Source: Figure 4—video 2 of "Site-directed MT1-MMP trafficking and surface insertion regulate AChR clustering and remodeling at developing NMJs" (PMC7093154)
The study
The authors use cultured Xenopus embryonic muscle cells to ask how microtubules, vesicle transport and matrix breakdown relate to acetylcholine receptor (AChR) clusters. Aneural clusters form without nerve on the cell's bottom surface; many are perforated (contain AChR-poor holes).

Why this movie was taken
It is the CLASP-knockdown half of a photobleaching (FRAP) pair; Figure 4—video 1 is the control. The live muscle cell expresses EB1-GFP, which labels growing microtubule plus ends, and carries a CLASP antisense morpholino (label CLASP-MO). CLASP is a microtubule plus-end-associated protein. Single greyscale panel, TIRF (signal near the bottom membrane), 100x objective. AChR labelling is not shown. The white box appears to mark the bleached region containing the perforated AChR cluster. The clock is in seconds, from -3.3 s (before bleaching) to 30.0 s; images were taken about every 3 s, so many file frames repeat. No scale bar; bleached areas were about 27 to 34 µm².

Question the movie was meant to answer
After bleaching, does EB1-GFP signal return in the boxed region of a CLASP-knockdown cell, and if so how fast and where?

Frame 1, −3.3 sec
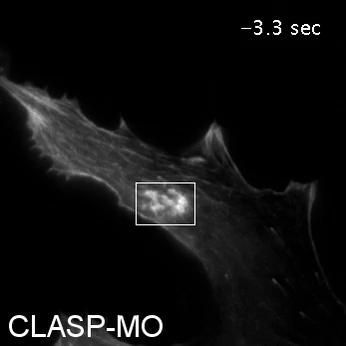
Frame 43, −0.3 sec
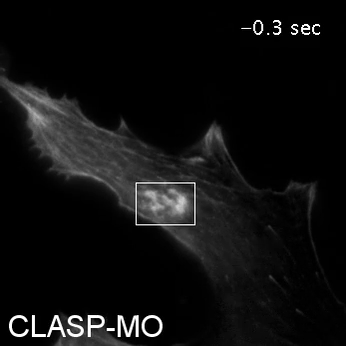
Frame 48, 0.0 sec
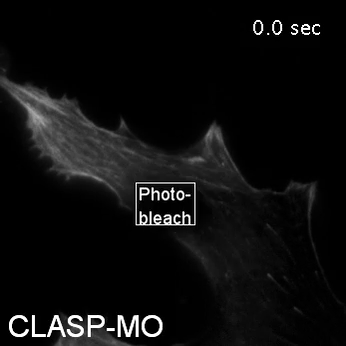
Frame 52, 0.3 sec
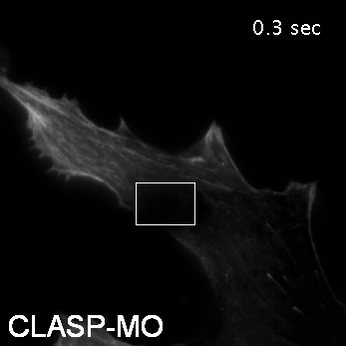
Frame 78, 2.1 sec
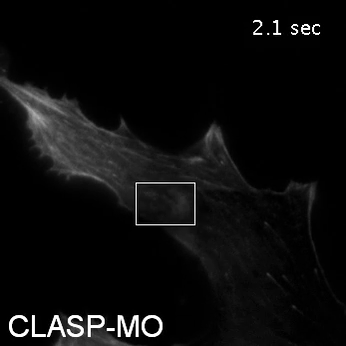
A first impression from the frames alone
EB1-GFP refills the same lobes and gaps, as if binding fixed sites rather than passing comets. Seen: lobes erased by 0.3 s return in place. By 9.3 s the layout closely matches the one before bleaching, and it stays recognisable to 30 s. Comets outside advance at about 0.1-0.15 µm/s, so steadily growing ends could cross several µm in that time and should rearrange the pattern. Known: EB1 normally marks growing ends and exchanges on them in well under a second in other cells. Inference: the molecules turn over while the places persist. The places could be ends growing into the cortex or paused there, EB1 held by a cortical or podosome-like scaffold, or a membrane relief that brings soluble EB1-GFP nearer the glass. In the last case the accumulation would not be a plus-end signal at all, which would change how any FRAP at these clusters is read.

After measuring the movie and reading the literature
EB1 refills a fixed pattern under receptor clusters
In both muscle cells filmed, one with CLASP knocked down and one control, the bleached microtubule-tip protein EB1 came back within seconds in the same lobes and gaps under a receptor cluster, so most of the signal is a standing pattern rather than passing tips, though what makes the pattern is not known.

EB1 is usually seen as comets: bright caps on growing microtubule ends. The source study treats its build-up under aneural AChR clusters as captured, slowed comets and uses FRAP to ask how CLASP affects their return.

Untested first: neither movie has a soluble, membrane, tubulin or receptor channel, so what makes the pattern cannot be settled. My only kinetic test for bound EB1 proved inconclusive.

The observation holds in 2 of 2 cells. The CLASP-MO movie contains 113 distinct images 0.3 s apart. After near-complete bleaching the same lobes and gaps return: correlation with the earlier pattern is -0.09 at 0.3 s, 0.94 at 4.2 s, then 0.97-0.98, well above flipped or shifted nulls. The fine pattern still correlates at 0.94 over 21 s, against about 0.3 in a comet-rich region of the same cell; regions with static fibres also persist. The control cell shows a finer network refilled in place (0.79 at 21 s), crossed by a few bright comets. Standing signal is 98% and 87% of the variance. The feature is thus not caused by CLASP loss, and comets are a minority of the signal in these two cells.

Bleaching also darkened cytoplasm outside the box, which recovered with it while distant regions dimmed. In the CLASP-MO box half-time follows position more than brightness. Inference: supply sets much of the recovery rate, so half-time is a weak measure of capture.

Why the lobes exist is open. For retained EB1 (0.45): before bleaching, cluster pixels faded more than equally bright pixels outside (0.90-0.91 against 0.95 in CLASP-MO; 0.89 against 0.99 in control), though brighter outside structures also faded slightly and few pixels could be matched. Lobe contrast seemed to lag the mean signal, but a uniform background of 5-10 grey levels explains most or all of it, so I withdraw any exchange time. For membrane relief (0.30): lobes and gaps recover to similar fractions, and podosome membranes are contoured elsewhere. Ends replaced at fixed sites (0.20) would fit the paper's slow comets.

The paper partly covers this: it reports enrichment, concedes exchange, and shows restored shapes unremarked in Figure 4F. A fixed cutoff gives a small late patch like that panel's CLASP-MO merge while the full pattern is already back, but does not reproduce the control merge. The population difference in half-time (n = 18 and 14) was not tested here.

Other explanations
1. Membrane relief or local cytoplasm showing soluble EB1-GFP (0.30). For: similar recovered fraction in lobes and gaps, supply-paced recovery, no robust contrast lag, contoured podosome membranes in another cell type (PMC7070051). Against: excess pre-bleach fading in lobes. Missing test: soluble or membrane marker.
2. Ends growing or paused in place, or ends repeatedly replacing each other at the same sites (0.20). For: paper measures dense, slow comets at clusters (0.10-0.12 vs 0.25 µm/s); endogenous EB1 puncta there. Against: 21 s at those speeds is about 2 µm, yet fine-pattern correlation stays 0.94 and 0.79. Missing test: nocodazole, tubulin co-imaging.
3. Artefact making the pattern itself: compression, drift, saturation, incomplete bleach (0.05). No pattern correlation is left at 0.3 s; drift and saturation are small.

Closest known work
Nearest: PMC7093154 (source, opened in part): same enrichment, same FRAP, restored shapes visible but unmeasured; read as captured comets with exchange as a caveat. Left as new: measurement that the pattern is restored in place in 2 of 2 cells, and that bleached surroundings pace recovery.
PMC4791250 (opened, passages): EB1-GFP FRAP on growing ends in HeLa, half-time about 0.2 s: rapid exchange is known; differs in single moving ends.
PMC8430516 (opened, passages): EB3 foci under AChR clusters in stained myotubes, fewer after drebrin knockdown; no live turnover in the passages read.
PMC4995097 (opened, passages): KANK1/talin/CLASP/LL5β complexes slow microtubule growth at the cell margin; candidate scaffold.
PMC7070051 (opened, passages): podosome core protrusion with surrounding membrane invagination; supports membrane relief.
PMC4159139 (abstract in search only): Drosophila Kank binds EB1 at muscle attachment sites.

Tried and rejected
Withdrawn: my first claim of a 1-3 s exchange time from the contrast lag. Compression did not explain it in CLASP-MO, but a small uniform background plus a smooth front explains much of it.
Rejected: repeated frames, drift, saturation, shift and flip nulls, brightness setting half-time (0.18, -0.09), specificity to CLASP knockdown (control shows it).
Failed: one compression run returned nothing; a contrast test on structures in the bleached ring outside the box gave no values.
Not measured: receptor registration, comet speeds in µm/s.

